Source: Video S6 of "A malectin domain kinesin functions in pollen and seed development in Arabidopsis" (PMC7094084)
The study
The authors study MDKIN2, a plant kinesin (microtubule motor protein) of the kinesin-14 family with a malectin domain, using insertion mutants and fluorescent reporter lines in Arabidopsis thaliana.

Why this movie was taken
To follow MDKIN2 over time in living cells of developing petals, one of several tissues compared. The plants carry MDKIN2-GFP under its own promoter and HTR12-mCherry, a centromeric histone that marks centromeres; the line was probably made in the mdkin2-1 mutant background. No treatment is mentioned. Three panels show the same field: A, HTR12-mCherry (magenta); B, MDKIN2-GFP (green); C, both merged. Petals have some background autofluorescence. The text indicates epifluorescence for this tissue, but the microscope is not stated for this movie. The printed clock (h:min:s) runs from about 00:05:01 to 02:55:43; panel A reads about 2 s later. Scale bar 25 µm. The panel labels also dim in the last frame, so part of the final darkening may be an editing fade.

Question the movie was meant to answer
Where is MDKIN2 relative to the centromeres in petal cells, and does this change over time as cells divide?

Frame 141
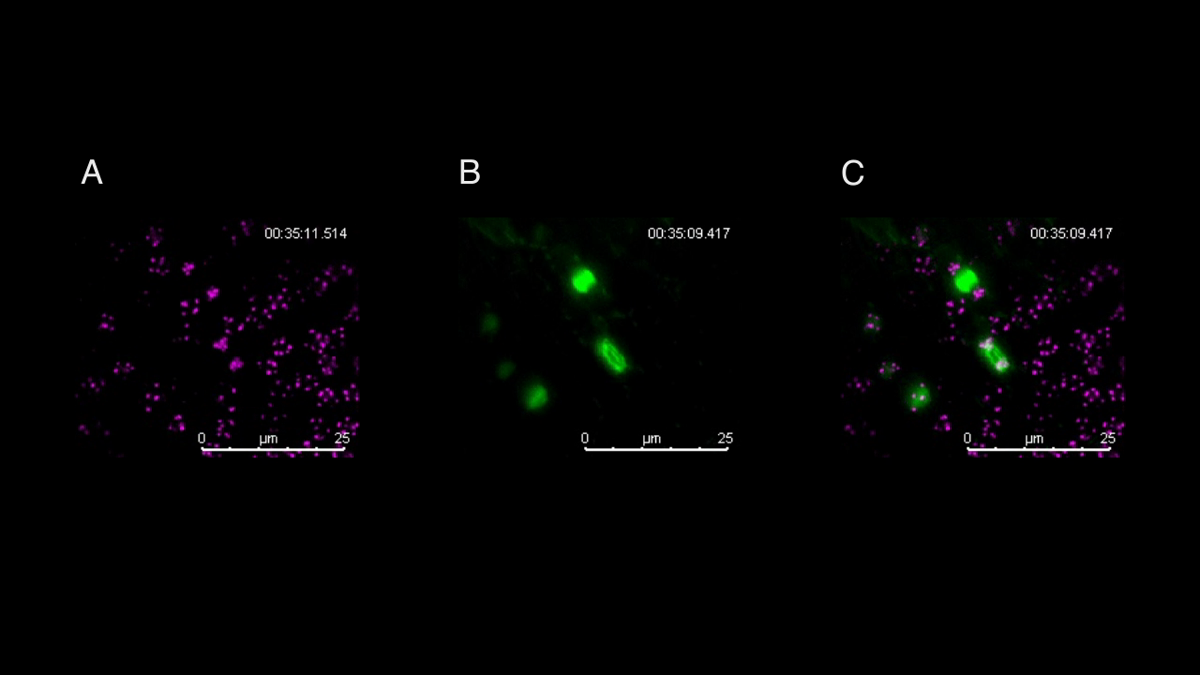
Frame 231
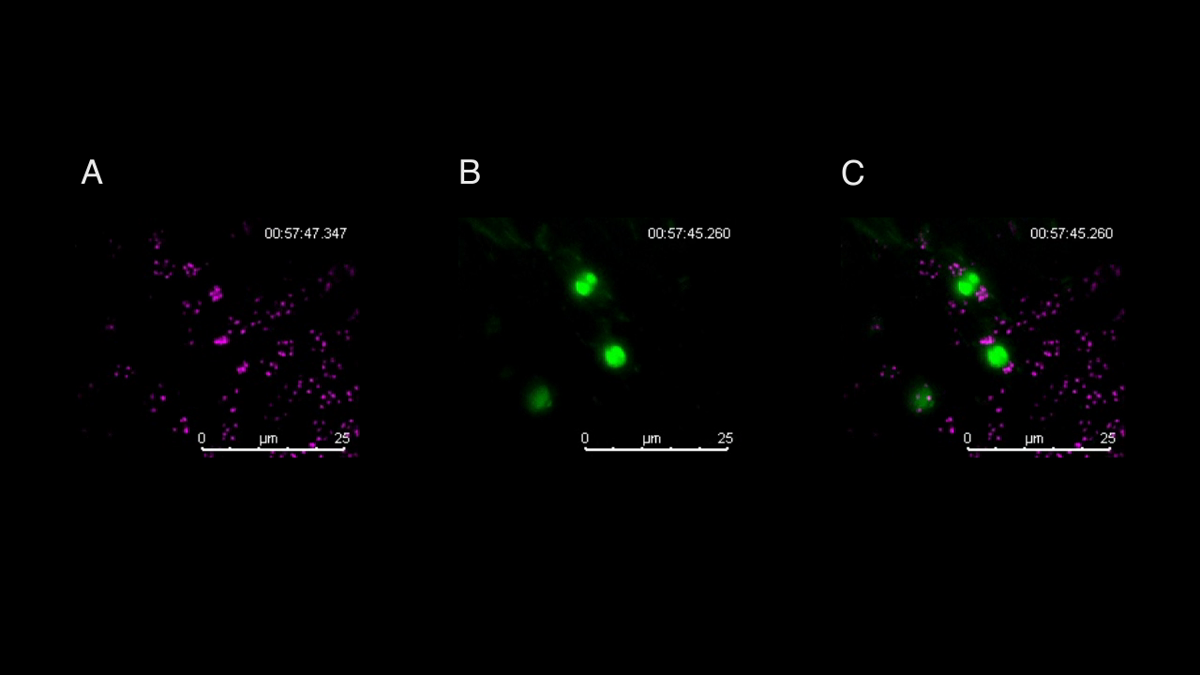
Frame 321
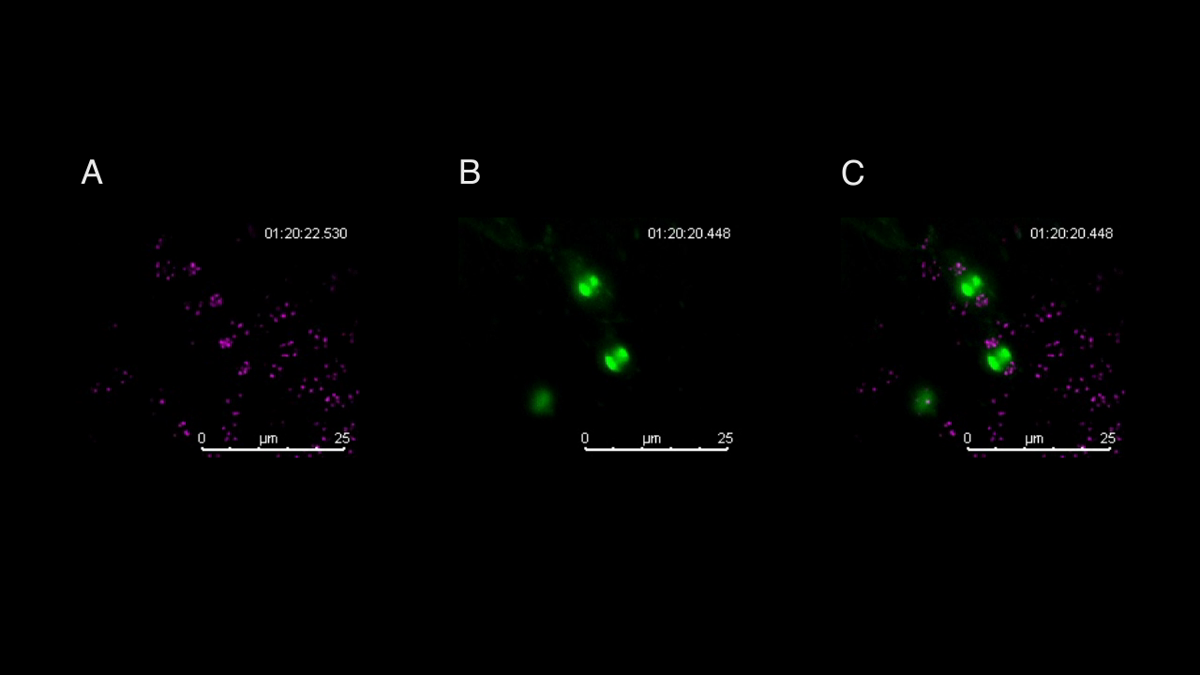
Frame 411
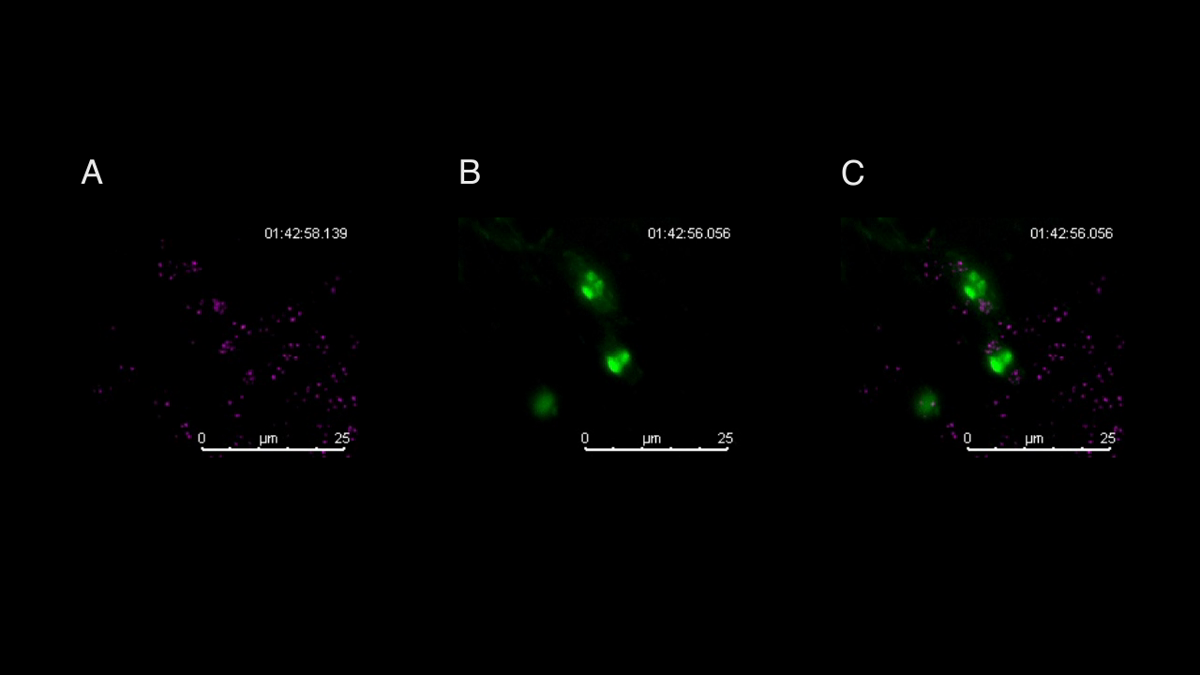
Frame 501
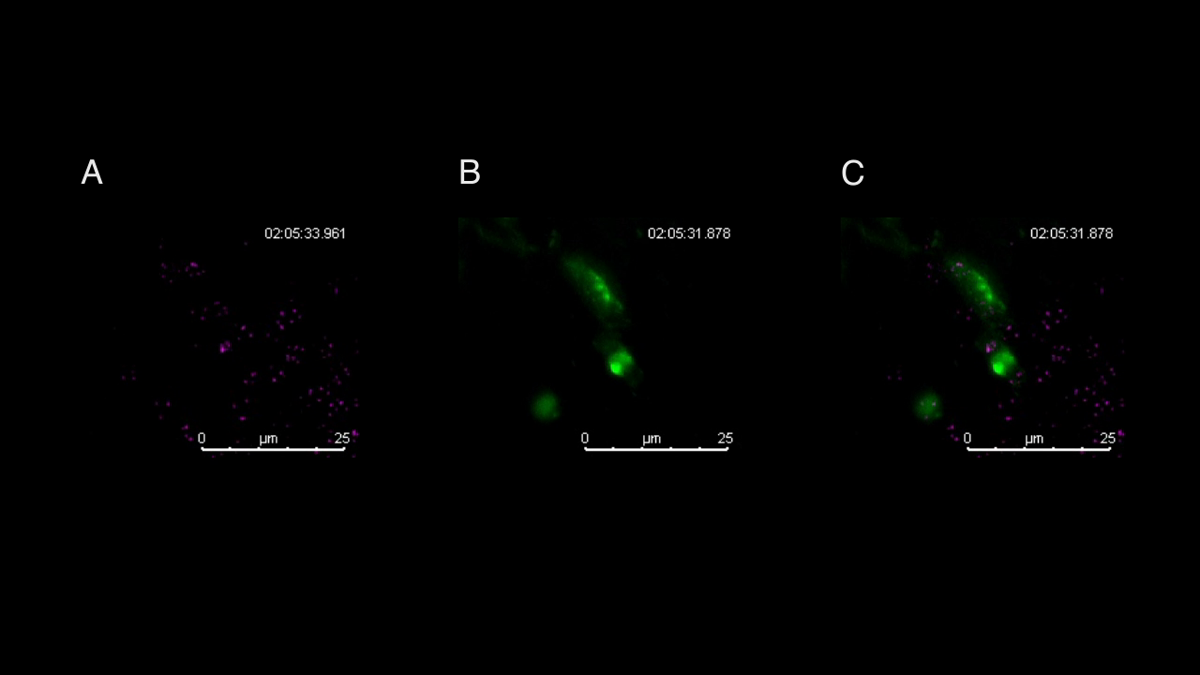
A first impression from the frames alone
MDKIN2 division array persists about an hour as two lobes that nearly span the cell, so the delay may lie in disassembly rather than expansion. Seen: the older cell keeps two lobes from about 40 to beyond 90 min with little widening, and the younger from about 65 to 125 min. By eye, the outer span of the lobes is close to the width of the MDKIN2 haze that later fills the same cell (roughly 5 versus 6 µm). Known: a phragmoplast normally expands as a ring and disassembles on reaching the wall. Inference: the array may already be near the side walls in these narrow cells, so the long phase would be slow fusion or slow release of the motor, not slow outward growth. This alternative is missing from the notes. A photodamage or reporter effect remains possible, as the line may be in the mdkin2-1 background.

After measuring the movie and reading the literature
Slow, stalled division arrays in two petal cells
In 2 of 2 dividing petal cells in one film, a motor protein that marks the cell-dividing machinery stayed between the daughter nuclei for about 90 minutes or more, but one cell's machinery also grew slowly beforehand, so the delay is not confined to final disassembly, and whether the machinery had reached the cell walls was not tested.

First, what could not be tested. The claim needs the position of the side walls, cell-plate attachment, microtubules and a low-light control. None exists for this petal movie, so wall contact and cause remain untested.

Two cells divide here. In 2 of 2, MDKIN2-GFP gathers between the separating centromere clusters, hollows into two lobes and stays. The older cell is past anaphase at the start and keeps a compact array until about 95-100 min. The younger enters anaphase at 28-35 min, shows two lobes from about 58 to 118 min, and one strong lobe to about 141 min. 'About an hour' is real and understates the life of the whole array.

Little widening holds for 1 of 2. The older array goes from 3.6 to 4.1 µm and back to 3.4 µm. The younger widens from 2.6 to 4.2 µm over 45 min, then stops. A seed-coat plate measured at half height widens from about 4.1 to 5.8 µm, so growth is detectable.

The reader's useful point is the comparison with cell width. Plateau arrays of 4.1-4.2 µm are similar to later haze, mostly 3.5-4.4 µm. Several measurements speak against a wall-to-wall array. The older cell's lobes move from 2.0 to 3.1 µm apart on breakup. Haze near its middle reaches 5.4 µm, and the younger cell's upper-right haze edge may lie 0.8 µm beyond the array. Partial saturation also inflates array width.

'Disassembly rather than expansion' does not hold as written. In the one cell followed from anaphase, growth was 0.035 µm/min, against 0.64 µm/min and about 20 min for cytokinesis in Arabidopsis roots. Its centromeres also stayed in a tight plate for at least 15 min. That cell lets go one side first, which would fit the unsynchronized attachment reported in roots; the older cell gives no clear equivalent.

Why these cells are slow is open. Frequent epifluorescence is a plain candidate; red signal falls about 4-fold. In seed coat 2 of 2 divisions clear faster, as do roots, but tissue, light and mounting differ. The reporter rescues seed and pollen.

The paper describes plate, ring and weak nuclear return in petals; I found no petal timing or span. The nearest result is slow disassembly at the cortex in maize tan1. What is new is a width curve for two cells from one movie.

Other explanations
1. The reader's version, expansion finished and delay only in disassembly: about 15%. For: plateau or shrinkage for 35-55 min at near haze width. Against: in 1 of 1 cell followed from anaphase, growth itself took about 45 min.
2. Expansion continuing out of view in depth: about 15%. For: single blurred plane, uneven lobes. Against: nothing here can exclude it.
3. A true stall short of the walls: about 15%. For: cell 1's lobes move 1.1 µm further apart on breakup, possible 0.8 µm gap in cell 2. Against: array and haze total widths are similar; cell 2 shows no clear outward step.
Causes of the slowness, all untested: photodamage or mounting stress (epifluorescence every 2.5 min, 4-fold fall in red signal; no light-dose control); petal tissue timing; MDKIN2 lingering without microtubules. A faulty reporter is less likely: the construct complements mdkin2-1 seed and pollen defects and tagged roots divide promptly in Fig. 7, but petal rescue is not shown.

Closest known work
Nearest: PMC11234383 (passages opened), which states that phragmoplast disassembly at the cortex takes twice as long in maize tan1 as in wild type (citing Martinez 2017). Same idea of delay at the cortex; differs in species, genotype and tubulin marker, and contact with the cortex is demonstrated there.
PMC11074315 (opened): Arabidopsis roots, wild type about 20 min and 0.64 µm/min; aur1 aur2 35 min and 0.39 µm/min. Slow expansion, mutant cause.
PMC10355833 (opened): attachment is not synchronous round the plate; phragmoplast remains at the leading zone of the partly attached plate.
PMC5443160 (opened): ktn1-2 prolongs expansion, still reaching the wall.
PMC7094084 (source, opened): localization only.
Left as new: only the petal timing and width curve of MDKIN2 in two cells of one movie.

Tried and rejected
S5 clock first sought in the wrong rows, then read. A first pass on S5 ran out of memory. Haze width at the plate centre at 110-145 min was set aside because bright remnants dominate. Cell 1's fitted centre is extrapolated late, so late positions carry an offset; widths do not. S5 widths outside the plate stage are nuclei or spindle. S5 plate width is the largest of three tested angles, so it is approximate. One-sided release was not claimed for both cells: in cell 1 the right/left ratio falls to 0.77 at 95 min and then reverses above 1 after breakup.

